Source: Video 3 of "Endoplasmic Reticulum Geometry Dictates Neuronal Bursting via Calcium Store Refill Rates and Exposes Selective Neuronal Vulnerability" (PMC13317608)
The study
The authors grow cortical neurons from human induced pluripotent stem cells (NGN2-induced iNeurons), change the shape of their ER, and image calcium in the living cells.

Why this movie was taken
It tests one way of changing ER shape. A sparse subset of cells was made to overexpress RTN3a-Halo, an ER membrane protein used to turn the tubular ER into vesicles; expression was switched on with doxycycline about one week before imaging, in already differentiated neurons. Unlabelled cells in the same field serve as controls. Left: RTN3a-Halo labelled with the dye JFX650 (magenta; panel label JF650). Middle: cytosolic calcium from the genetically encoded sensor Neuroburst, in false colour (apparently blue low to red high; no colour scale is given). Right: merge. No drug or stimulus is described for this recording. Confocal, 63× objective, about 2.3 frames per second; the printed clock runs from 0 to about 65 s. Scale bar 20 µm.

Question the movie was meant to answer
How does cytosolic calcium behave over time in RTN3a-Halo-expressing neurons compared with non-expressing cells in the same field?

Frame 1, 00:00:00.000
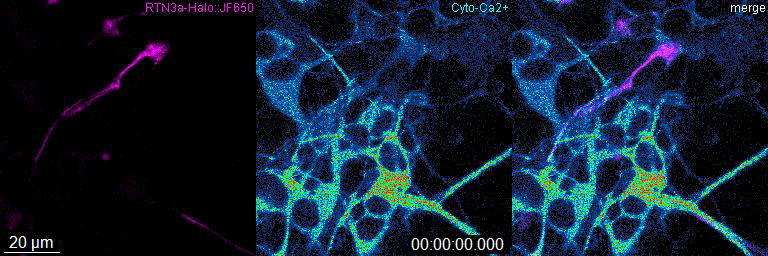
These are human cortical iNeurons, packed cell bodies and crossing neurites in which the ER normally runs as one continuous membrane network from the nuclear envelope into axon and dendrites. That network takes up calcium through SERCA pumps and releases it through IP3 and ryanodine receptors, so it helps shape the cytosolic rises set off by firing and calcium entry through voltage-gated channels. RTN3a inserts hairpins that curve ER membrane; in COS-7 cells, excess fly reticulon breaks the network into bright puncta [PMC6876568]. A week of overexpression is meant to break the tubules into vesicles, and the experiment asks whether such a cell still handles calcium like its neighbours.

One RTN3a-Halo neuron stands out. Its compact bright end caps an oval, sensor-poor nucleus, so it is probably the cell body, and a long process leaves it toward the cluster. A second, dimmer labelled cell body caps its own nucleus nearby, and a separate labelled process runs beside a thick unlabelled neurite. At this scale the label shows which cells express RTN3a, but vesiculation itself cannot be resolved. Both expressing cell bodies contain visible Neuroburst, at a low level, whereas an apparently unlabelled soma and its thick neurites read highest. Many neighbours are intermediate. Because brightness also depends on sensor expression and focal plane, this one frame cannot separate resting from active cells; changes within each cell over time will be more telling.

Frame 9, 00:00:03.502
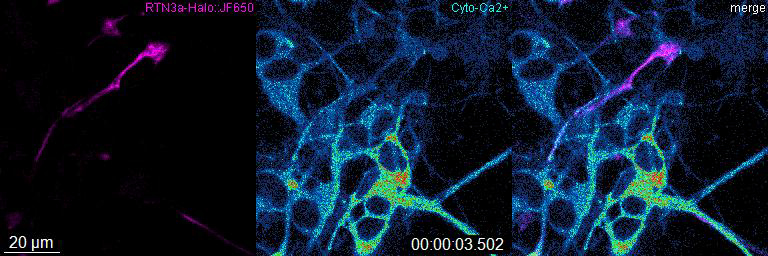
The recording opens near the top of a shared calcium rise, and the unlabelled neurons leave it at different times. In the first one to two seconds Neuroburst is still climbing in the lowest soma, in the upper-left soma and along the upper edge of the brightest soma, so calcium entry still outpaces removal there. The left-hand cytoplasm of the cluster peaks at about 1 s and has lost most of its excess by 3.5 s, and the thin neurite near the upper-left cells declines almost from the start. The brightest soma and its thick neurite begin to fall only near 3 s, while the lowest soma is still close to its peak. A fall over seconds fits calcium entry slowing while plasma-membrane pumps, sodium-calcium exchange, SERCA and mitochondria remove the ion, though sensor unbinding also shapes the decay.

Because some cells rise while others fall, and RTN3a-Halo label is steady, bleaching or focus drift is a poor explanation. A compact spot in the left group also persists while its surroundings dim, perhaps accumulated sensor.

The main RTN3a-Halo neuron's cell body stays low with no clear decay, and so does the second expressing cell body. Either they missed this event or any response was very small.

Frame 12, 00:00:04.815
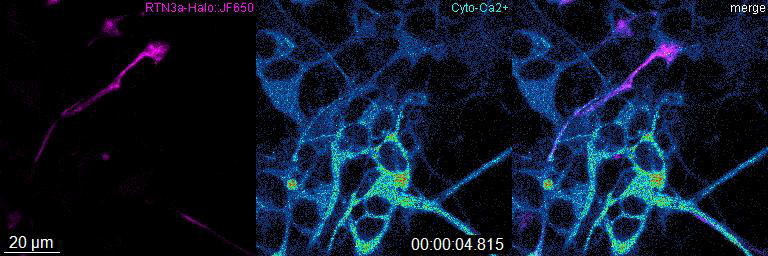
The unlabelled neurons are still clearing calcium, and no cell starts a new rise. The decline now includes cells that lagged before: the lowest soma, still near its peak at 3.5 s, falls to about 60% of its excess, and the brightest soma, its thick neurites and the cell above it also drop, while the left-hand cytoplasm comes close to rest. The gap between cells remains when each is compared with its own peak. Peak height or sensor amount therefore cannot explain it alone; calcium entry probably ended later in the lagging cells, or they remove it more slowly.

The compact spot in the left group holds its level through this fall, which strengthens the idea of accumulated sensor or a damaged fragment that does not follow cytosolic calcium.

The bright end of the RTN3a-Halo neuron remains low and flat. The far stretch of its process dims slightly, but unlabelled neurites overlap there, so the source is uncertain. A decay alone cannot show whether this neuron joined the event; the next rise will be the better test.

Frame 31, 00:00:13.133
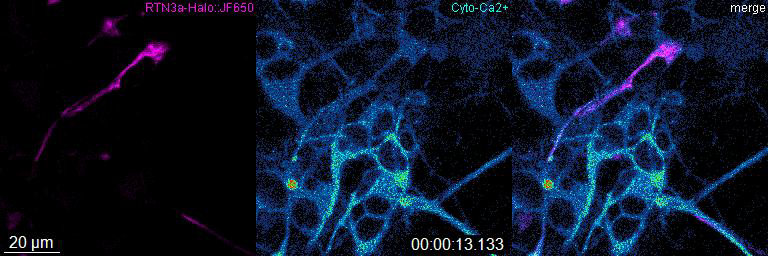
The unlabelled neurons finish clearing their shared calcium rise and settle near rest. Most of the remaining fall comes early: by about 7.4 s the brightest soma, its thick neurites and the lowest soma have lost most of their excess Neuroburst signal, and from then to 13 s they hold nearly level. Such a plateau suggests that pumps and exchangers now balance a small resting leak, with no new synchronized entry of calcium.

Cells still differ at this plateau. The junction beside the brightest soma and the long vertical neurite stay above their neighbours, so part of their earlier lead was probably sensor amount or local thickness rather than a larger calcium rise. The compact spot stays high without following the decay, again unlike a responding soma.

The main RTN3a-Halo neuron remains low and flat. Because its neighbours are now quiet too, this stretch does not distinguish it from them, but it supplies a baseline for judging any next rise.

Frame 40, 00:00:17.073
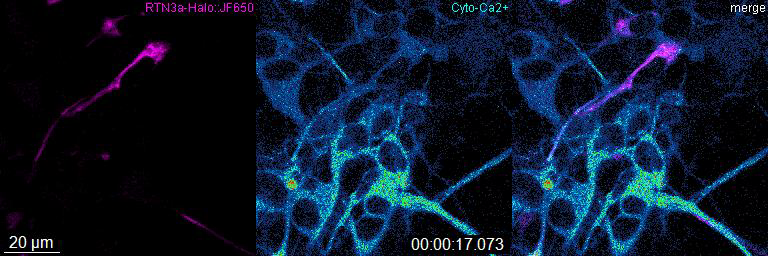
A second calcium rise is starting in the unlabelled neurons. They stay at rest until about 15.8 s; by 16.6 s Neuroburst climbs in the brightest soma, its thick neurite and a thin neurite near the left-hand upper cells. By 17.1 s these are stronger, and the crossing neurite and cytoplasm around the compact spot have joined. Separated cells switching on within about a second suggests a network burst, probably with synaptic drive triggering spikes and calcium entry through voltage-gated channels; ER release may add to it. In other human iPSC-derived cortical cultures the spontaneous calcium oscillations stop in the sodium-channel blocker TTX and shrink when AMPA or NMDA receptors are blocked [PMC7581002]. Thin neurites can show entry early because they have much membrane for little volume, but at 0.44 s per frame the starting cell cannot be identified.

The compact spot does not rise with its surroundings, again unlike responding cytosol.

The main RTN3a-Halo neuron shows no clear rise yet. Several unlabelled upper somata are also near baseline, so its silence is not distinctive at this onset. Its cell body rests at nearly the same displayed Neuroburst level as the unlabelled upper-left soma, so it has enough signal for a comparable late response to be seen.

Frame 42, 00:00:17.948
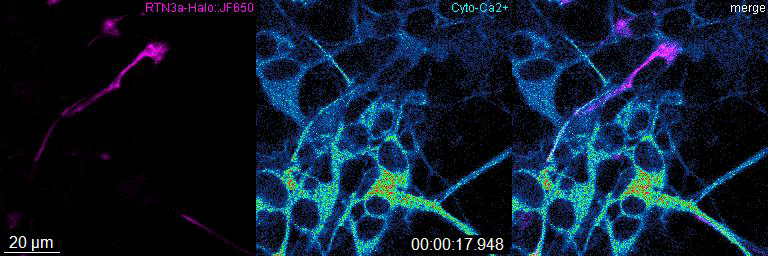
The second calcium rise is building and spreading through the unlabelled neurons, with entry still outpacing clearance. Neuroburst climbs in both steps in the brightest soma and its thick neurite, while the left-hand cytoplasm rises until the compact spot barely stands out from it. The upper-left soma and the cells at the top of the cluster, near rest before, now rise modestly. This staggered recruitment within about a second fits a network burst in which repeated spikes add calcium faster than pumps remove it, though slow sensor binding could also stretch the climb.

The main RTN3a-Halo neuron's compact end stays low, but signal clearly increases along the far stretch of its process. Nearer the cell body, where the strands separate, the rising line runs about 2 µm to the side of the main labelled strand, and the labelled stretch closest to the cell body does not rise. An unlabelled neurite running alongside is therefore the better explanation. In the far stretch label and rising line coincide, so a local response there cannot be excluded.

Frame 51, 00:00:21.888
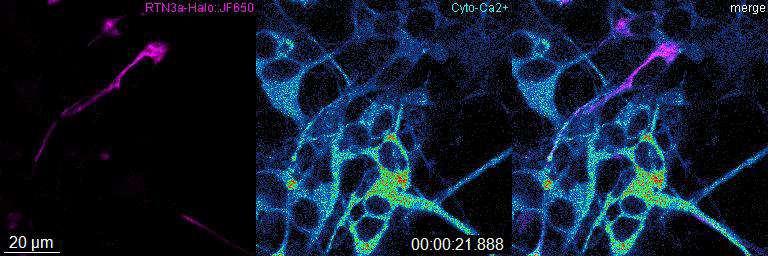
The unlabelled neurons pass the peak of their second calcium rise, and clearance overtakes entry at different times in different cells. Neuroburst in the left-hand cytoplasm tops out at about 18.4–19.3 s and is clearly falling by 21 s, while the brightest soma peaks near 19.3–20.1 s. The lowest soma and the upper-left soma climb later and are still closest to their peaks at 21.9 s. The cell above the brightest soma also starts late, reaching half its rise more than a second after it, but by 21.9 s it has lost about half its excess. The edge it shares with the brightest soma follows the same course and looks hotter mainly because it was already higher at rest.

The lowest soma also lagged in the first decay. Because it now rises late as well, delayed calcium entry probably contributes to its late recovery. In the upper cell a late start without a longer rise points to delayed recruitment rather than slow clearance.

The compact spot stands out again as its surroundings clear. Signal along the far stretch of the main RTN3a-Halo process peaks and fades with the unlabelled cells, still compatible with an overlapping neurite. Its compact end shows no clear rise through the peak, changing by no more than about 5%, while the upper-left soma, resting at a similar displayed level, gains about half.

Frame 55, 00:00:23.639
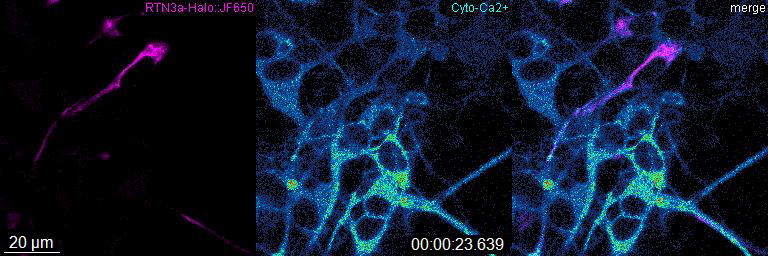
The unlabelled neurons are now clearing the second calcium rise together, with the late cells joining the decline. Neuroburst falls over these 1.8 s in the brightest soma, its thick neurites, the lowest soma, the upper-left soma and the cell above the brightest one. The left-hand cytoplasm, well past its peak, dims more gently. No cell shows a fresh rise, so calcium entry has probably dropped below removal by pumps, exchangers, SERCA and mitochondria throughout the visible group.

The left-hand cytoplasm again recovers before the brightest soma, and the lowest soma recovers last, as in the first decay. That repetition points to lasting differences between cells in when entry stops or how fast calcium is removed. The upper-left soma still holds about a third of its excess at 23.6 s, so it belongs with the late cells and not with the left-hand group. The edge beside the upper cell has already lost most of its excess and still looks high because of its resting offset. The compact spot stays high.

The far stretch of the main RTN3a-Halo process keeps dimming with nearby unlabelled neurites, so its source remains unresolved. Its compact end stays low and flat, so no delayed response is visible there so far.

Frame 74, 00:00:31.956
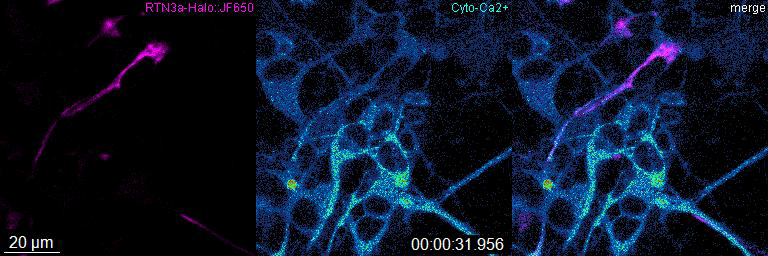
The unlabelled neurons complete their second recovery and return to rest, with no new calcium rise through 32 s. Most of the remaining fall comes by about 26–28 s: Neuroburst drops in the brightest soma, its thick neurites, the upper-left soma, the cell above the brightest one and, last, the lowest soma, then stays nearly level. The left-hand cytoplasm, further along already, loses only a little more. Removal has therefore probably come back into balance with resting leak, as it did between the first two rises.

The edge between the brightest soma and the upper cell, the junction beside that soma and the vertical neurite still read above their neighbours at rest. This again favours local thickness, overlap or sensor amount for that offset. The compact spot also persists.

The main RTN3a-Halo neuron's compact end remains low and flat, so no late response followed its neighbours' burst, and the second expressing cell body is flat too. The far stretch of the process has settled, leaving the overlapping neurite unresolved.

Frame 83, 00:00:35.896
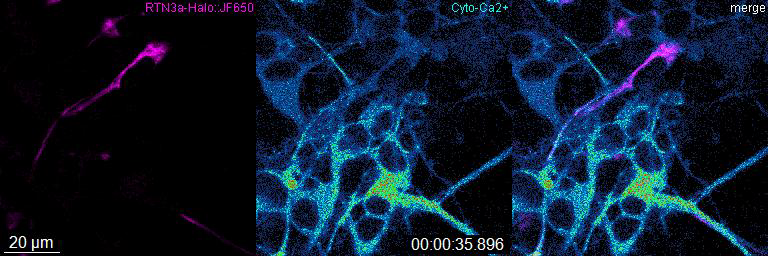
The unlabelled neurons start a third calcium rise, about 17 to 18 s after the second began, so the network is probably bursting repeatedly and resetting between bursts. They stay near rest until about 33 s. Neuroburst then climbs first in the brightest soma and its thick neurite, and in the thin neurite near the upper-left cells, with the increase evident by 34.1–34.6 s. The cytoplasm around the compact spot is still near rest at 35.0 s and jumps by 35.9 s. The left-hand cells also joined after these two sites last time, which suggests a preferred recruitment route, although different sensor loads could shift apparent onsets. The upper-left soma has barely responded.

Within the main RTN3a-Halo neuron, the compact end stays low. Signal along its far stretch rises only when the adjoining left-hand cytoplasm does, which favours an overlapping unlabelled neurite from that group. The thin active neurite reaches the expressing process without a clear rise there, but whether they form a synapse is unknown.

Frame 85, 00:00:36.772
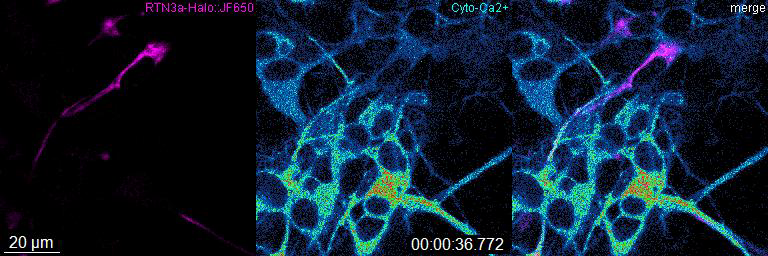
The third calcium rise is still building and recruiting more unlabelled neurons, so entry continues to outpace removal. Neuroburst climbs further in the brightest soma and its thick neurite. The left-hand cytoplasm also rises until the compact spot again blends into it. The upper-left soma, barely responding before, now brightens clearly, repeating its late place in the second burst. This supports a reproducible late recruitment of that cell. The lowest soma is rising too. A fine neurite crossing the left-hand group becomes distinct only at 36.8 s, probably through calcium entry, though a slight focus change could contribute.

Along the far stretch of the main RTN3a-Halo process, signal strengthens at 36.3 s, and the line reaching toward the thin active neurite comes up in the same frames, as one active fibre would. Where the strands separate, that line again lies to the side of the main labelled strand, so a neighbouring neurite remains likely, although a response in the far labelled stretch cannot be excluded. The compact end shows no clear rise for a second burst.

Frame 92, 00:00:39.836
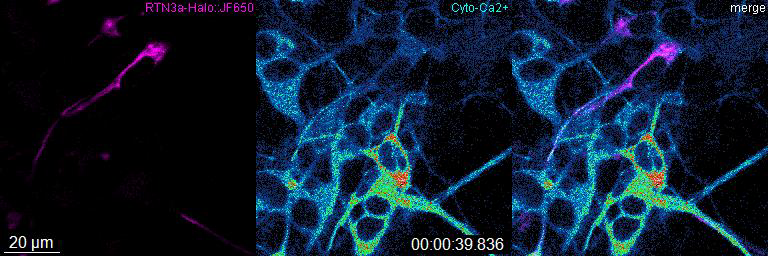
The third calcium rise passes its peak in nearly the same staggered order as the second. Neuroburst in the left-hand cytoplasm tops out near 37 s and falls steadily, so the compact spot stands out again. The brightest soma, with its thick neurite and the process below it, peaks at about 37.6–38.5 s and then dims, so clearance now exceeds entry there. The cell above it climbs only from about 36.8 s, reaches half its rise about 1.6 s after the brightest soma and peaks near 38–39 s; it is still high at 39.8 s, along with the neurite rising from it. The lowest and upper-left somata are also high.

The hot edge between the brightest soma and the cell above keeps the upper cell's timing while the rest of the brightest soma falls. It is therefore probably the upper cell's own cytoplasm, not just added thickness from overlap. Because the upper cell is already late on the way up, delayed recruitment, perhaps through an extra synaptic step, fits better than slow clearance.

The far stretch of the main RTN3a-Halo process fades with the left-hand cells, again favouring a neighbouring neurite. Its compact end shows no clear rise through this second full peak: it changes by about 3%, while the upper-left soma again gains about half.

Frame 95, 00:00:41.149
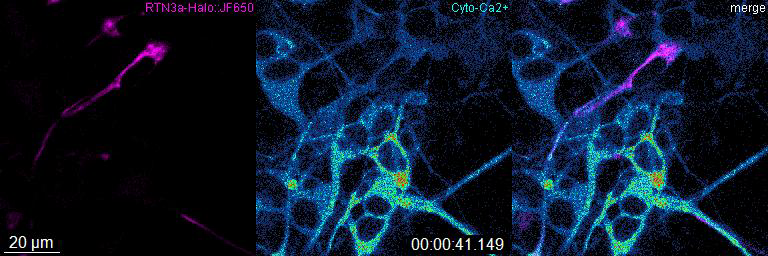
All visible unlabelled neurons are now clearing the third calcium rise, because the late cells have joined the decline. Neuroburst falls in the rim of the cell above the brightest soma, in the neurite rising from it and in the hot edge they share, while the brightest soma, its thick neurites, the upper-left soma and the lowest soma dim alongside. Calcium removal therefore probably exceeds entry across the group. The lowest soma keeps the largest share of its excess at 41.1 s. The hot edge reads highest outright, but since it also stood out at rest, cell overlap or sensor amount probably adds to the upper cell's late timing.

The left-hand cytoplasm, which began clearing earlier, is nearing rest, leaving the compact spot prominent. The fine neurite crossing the left-hand group fades with the late cells, so its appearance during the burst was more likely calcium entry than refocusing.

Along the far stretch of the main RTN3a-Halo process the whole line fades together. Its lower segment still shows because it was brighter at rest, not because it clears late. The compact end stays flat, with no delayed response so far.

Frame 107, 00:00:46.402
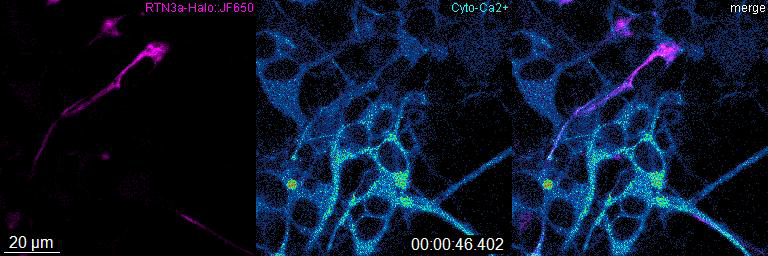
The unlabelled neurons complete their third recovery and settle near rest, so calcium removal again comes back into balance with resting leak and no new burst has begun by 46.4 s. Most of the remaining fall is over by about 43 to 44 s: Neuroburst drops most in the hot edge shared by the brightest soma and the upper cell, in the upper cell's rim and in the lowest soma, with little change afterward. The repeated return to a similar level suggests that clearance keeps pace with bursting, without obvious calcium build-up.

The shared edge, the junction beside the brightest soma and the vertical neurite keep their resting offset, as between earlier bursts. The compact spot stays high while nearby cytoplasm clears; it is slightly dimmer than at the start, as slow sensor loss or bleaching would give.

The far stretch of the main RTN3a-Halo process returns to its own resting level, brighter toward its lower end. Its compact end completes a second full burst cycle without a visible rise or delayed response, although its sensor level resembles that of responding neighbours.

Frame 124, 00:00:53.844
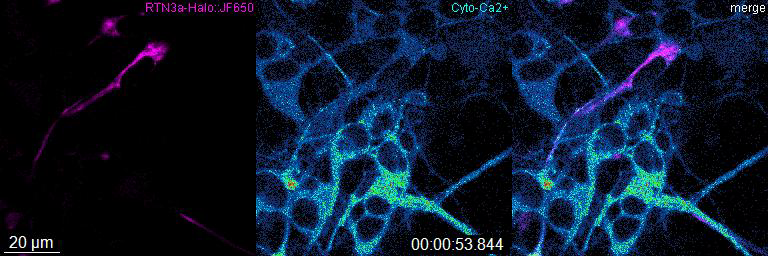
The unlabelled neurons start a fourth calcium rise after several seconds near rest. They stay level through 52.5 s, and by 53.8 s Neuroburst is clearly up in the thin neurite near the upper-left cells, the left-hand cytoplasm around the compact spot, the brightest soma and its thick neurite. This onset comes about 19 s after the third, close to the previous gap, so these cells probably keep cycling between bursts of synaptically driven calcium entry and recovery.

The order at the start differs from last time. The thin neurite and the cytoplasm around the spot have covered more of their rise than the brightest soma, whereas in the third burst that cytoplasm trailed it. The earliest starters can therefore swap, and no fixed pacemaker cell is evident. The cell above the brightest soma and the upper-left soma are still close to rest, as at earlier onsets, so only the late recruits repeat clearly.

The main RTN3a-Halo neuron's compact end stays low, and the far stretch of its process shows no clear rise yet. That stretch strengthened only after the left-hand cytoplasm last time, so a rise there, or in the neighbour beside it, may still be coming.

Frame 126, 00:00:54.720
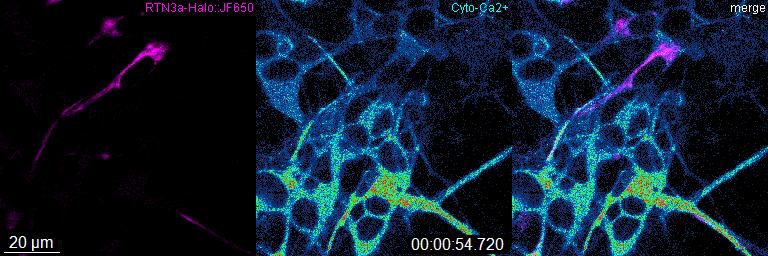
The fourth calcium rise is building in the unlabelled neurons, with entry still outpacing removal. Neuroburst climbs at both steps in the brightest soma and its thick neurite. The process below that soma and the long side neurite strengthen mainly by 54.7 s. The left-hand cytoplasm also rises, so the compact spot again merges into its surroundings. The upper-left soma gains less and the cell above the brightest soma still lags, repeating the late recruitment of earlier bursts.

The far stretch of the main RTN3a-Halo process brightens at 54.3 s and strengthens at 54.7 s, and the line reaching toward the thin active neurite climbs over the same two frames. No travel along it can be resolved, as expected if one fibre fires and spikes cross it far faster than a frame. The lower segment coincides with the label, but where the strands separate the active line again follows the side of the main labelled strand, so a neighbouring neurite remains likely without excluding the far labelled stretch. The compact end stays low.

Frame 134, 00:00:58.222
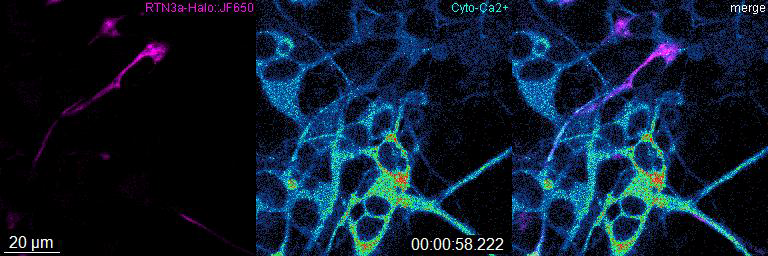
The unlabelled neurons pass the peak of their fourth calcium rise, and clearance overtakes entry in the now familiar order. Neuroburst in the left-hand cytoplasm tops out at about 55–56 s and then falls, uncovering the compact spot. The brightest soma and its thick neurite peak near 56 s and dim. The cell above climbs from about 55.2 s, peaks near 56.5–57 s in its rim, rising neurite and shared hot edge, and is clearing by 57.8 s. The lowest soma is last, still near its peak at 58.2 s. A third complete view makes stable differences between cells more likely than chance. The upper cell again reaches half its rise about 1.4 s after the brightest soma, and it loses its lead time on the way down no more slowly than that soma, which favours late recruitment over slow clearance.

The fine crossing neurite brightens at 55.2 s, peaks at 56–57 s and fades. That timing is closer to the late upper cell, so it may not belong to the left-hand group.

The far stretch of the main RTN3a-Halo process rises before that neurite and is fading by about 56.5 s, so the crossing neurite is not its main source. An adjacent neurite, or the far labelled stretch itself, remains possible. The compact end shows no clear rise through another peak.

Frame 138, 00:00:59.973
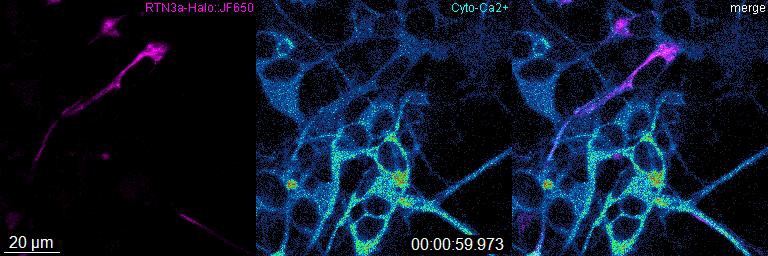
The unlabelled neurons are now all clearing the fourth calcium rise, with no cell starting a new one. Neuroburst falls in the brightest soma, the upper-left soma, the rim of the upper cell and the hot edge, so removal probably exceeds entry across the group. The lowest soma again trails, keeping more than half its excess at 60 s. The left-hand cytoplasm, which peaked earlier, loses only a little more. The vertical neurite changes little, consistent with its offset coming largely from thickness or sensor amount. The compact spot again stays high.

Along the far stretch of the main RTN3a-Halo process the signal fades from about half its excess to near rest, as does the fine crossing neurite. Its decline falls between those of the left-hand cytoplasm and the brightest soma, so it clears like an ordinary unlabelled cell. This gives no sign of slowed clearance by fragmented ER and keeps an overlapping neurite the likelier source. The compact end remains low and flat, with no delayed response.

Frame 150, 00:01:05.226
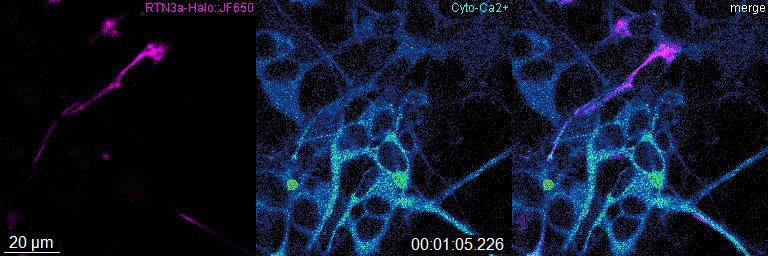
The unlabelled neurons complete their fourth recovery and return to rest, with no fifth burst by 65.2 s. Neuroburst falls mostly by about 62 s, especially in the lowest soma, the upper cell's rim and the hot edge, then stays nearly level, so removal again balances resting leak. The edge, junction and vertical neurite keep their offset, and the compact spot stays high, though a little dimmer than at the start.

The far stretch of the main RTN3a-Halo process is back at its resting level, its source still unresolved. The neuron's cell body has changed by only about 3–5% at each of three complete bursts, while the unlabelled upper-left soma, resting at a similar displayed level, gained a little over 50% each time. The second expressing cell body is just as flat. Changes this small match the faint haze spreading from active neighbours, so too little sensor is an unlikely reason for the silence.

Vesiculated ER could dampen calcium signals or excitability, but poor synaptic connection, ill health or the overexpressed protein itself could also explain this. Two flat expressing cell bodies, with ER shape unresolved, cannot establish the cause.

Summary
Human iNeurons work as a coupled network: synaptic drive probably triggers spikes, voltage-gated channels admit calcium, and pumps, exchangers, SERCA and mitochondria remove it. The recording opens near the top of one shared rise, with late cells still loading in the first two seconds, and most cells clear it by about 7 s. Three more shared rises follow, first clear at about 16.6, 34 and 53–54 s and roughly 17–19 s apart. Each climbs for two to four seconds in most cells, then decays to near rest by about 26–28, 43–44 and 62 s, to the same baseline, so clearance keeps pace with entry. A companion recording of such cultures bursts every 18–20 s, and it loses its shared bursts while the SERCA blocker CPA is present, so a working ER store seems to be needed.

The late part of the order repeats: the left-hand cytoplasm peaks first, the cell above the brightest soma starts late, and the lowest soma clears last. The first starters vary between bursts. RTN3a-Halo label stays steady throughout. Two labelled cell bodies show no clear rise. Signal along the far process of the main one rises with the bursts, most likely from an unlabelled neurite beside it.

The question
The movie answers largely, for few cells. Unlabelled neurons show repeated, synchronized calcium rises, whereas the cell bodies of two RTN3a-Halo neurons stay flat: they change by about 2–6% at each peak, while the unlabelled upper-left soma, resting at a similar displayed level, gains a little over 50%. Peaks near 19–20, 38 and 56 s, against rest at 9–15, 28–32, 45–52 and 65.2 s, show this contrast. Lack of sensor is therefore an unlikely reason. Along the process near the cell body the label does not rise. Farther on, the active line lies about 2 µm to the side of the main labelled strand, and only in the last stretch do the two coincide, so a local response there is unresolved. A separate labelled process beside a thick neurite also lies off the line that rises. In a companion recording with a different ER-shaping construct, labelled areas rise much less than unlabelled ones. Poor connection, ill health or an effect of overexpression itself could still explain the flatness; without resolved ER shape or a Halo-only control, the movie cannot show that vesiculated ER is the cause.

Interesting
The cell above the brightest soma reaches half its rise 1.1–1.7 s after that soma in all three complete bursts, but stays above half for only about 4 s, against about 5 s. This favours delayed synaptic recruitment over longer firing or slow clearance. I am fairly sure of the lag and less sure of its cause; faster imaging with patch recording, then synaptic blockers, would test it.

The cytoplasm around the compact spot trailed the brightest soma at the start of the third burst but led it in the fourth. The network may start bursts from several places instead of one pacemaker. I am moderately confident of the swap, which is about one to two frames; faster, wider-field imaging would test it.

The compact spot in the left group stays high between bursts and dims slightly over the movie. It is probably aggregated sensor or a damaged fragment, though a calcium-loaded compartment is possible; I am moderately sure it is not ordinary responding cytosol. A calcium-insensitive co-marker, a viability dye and calcium chelation would distinguish these.

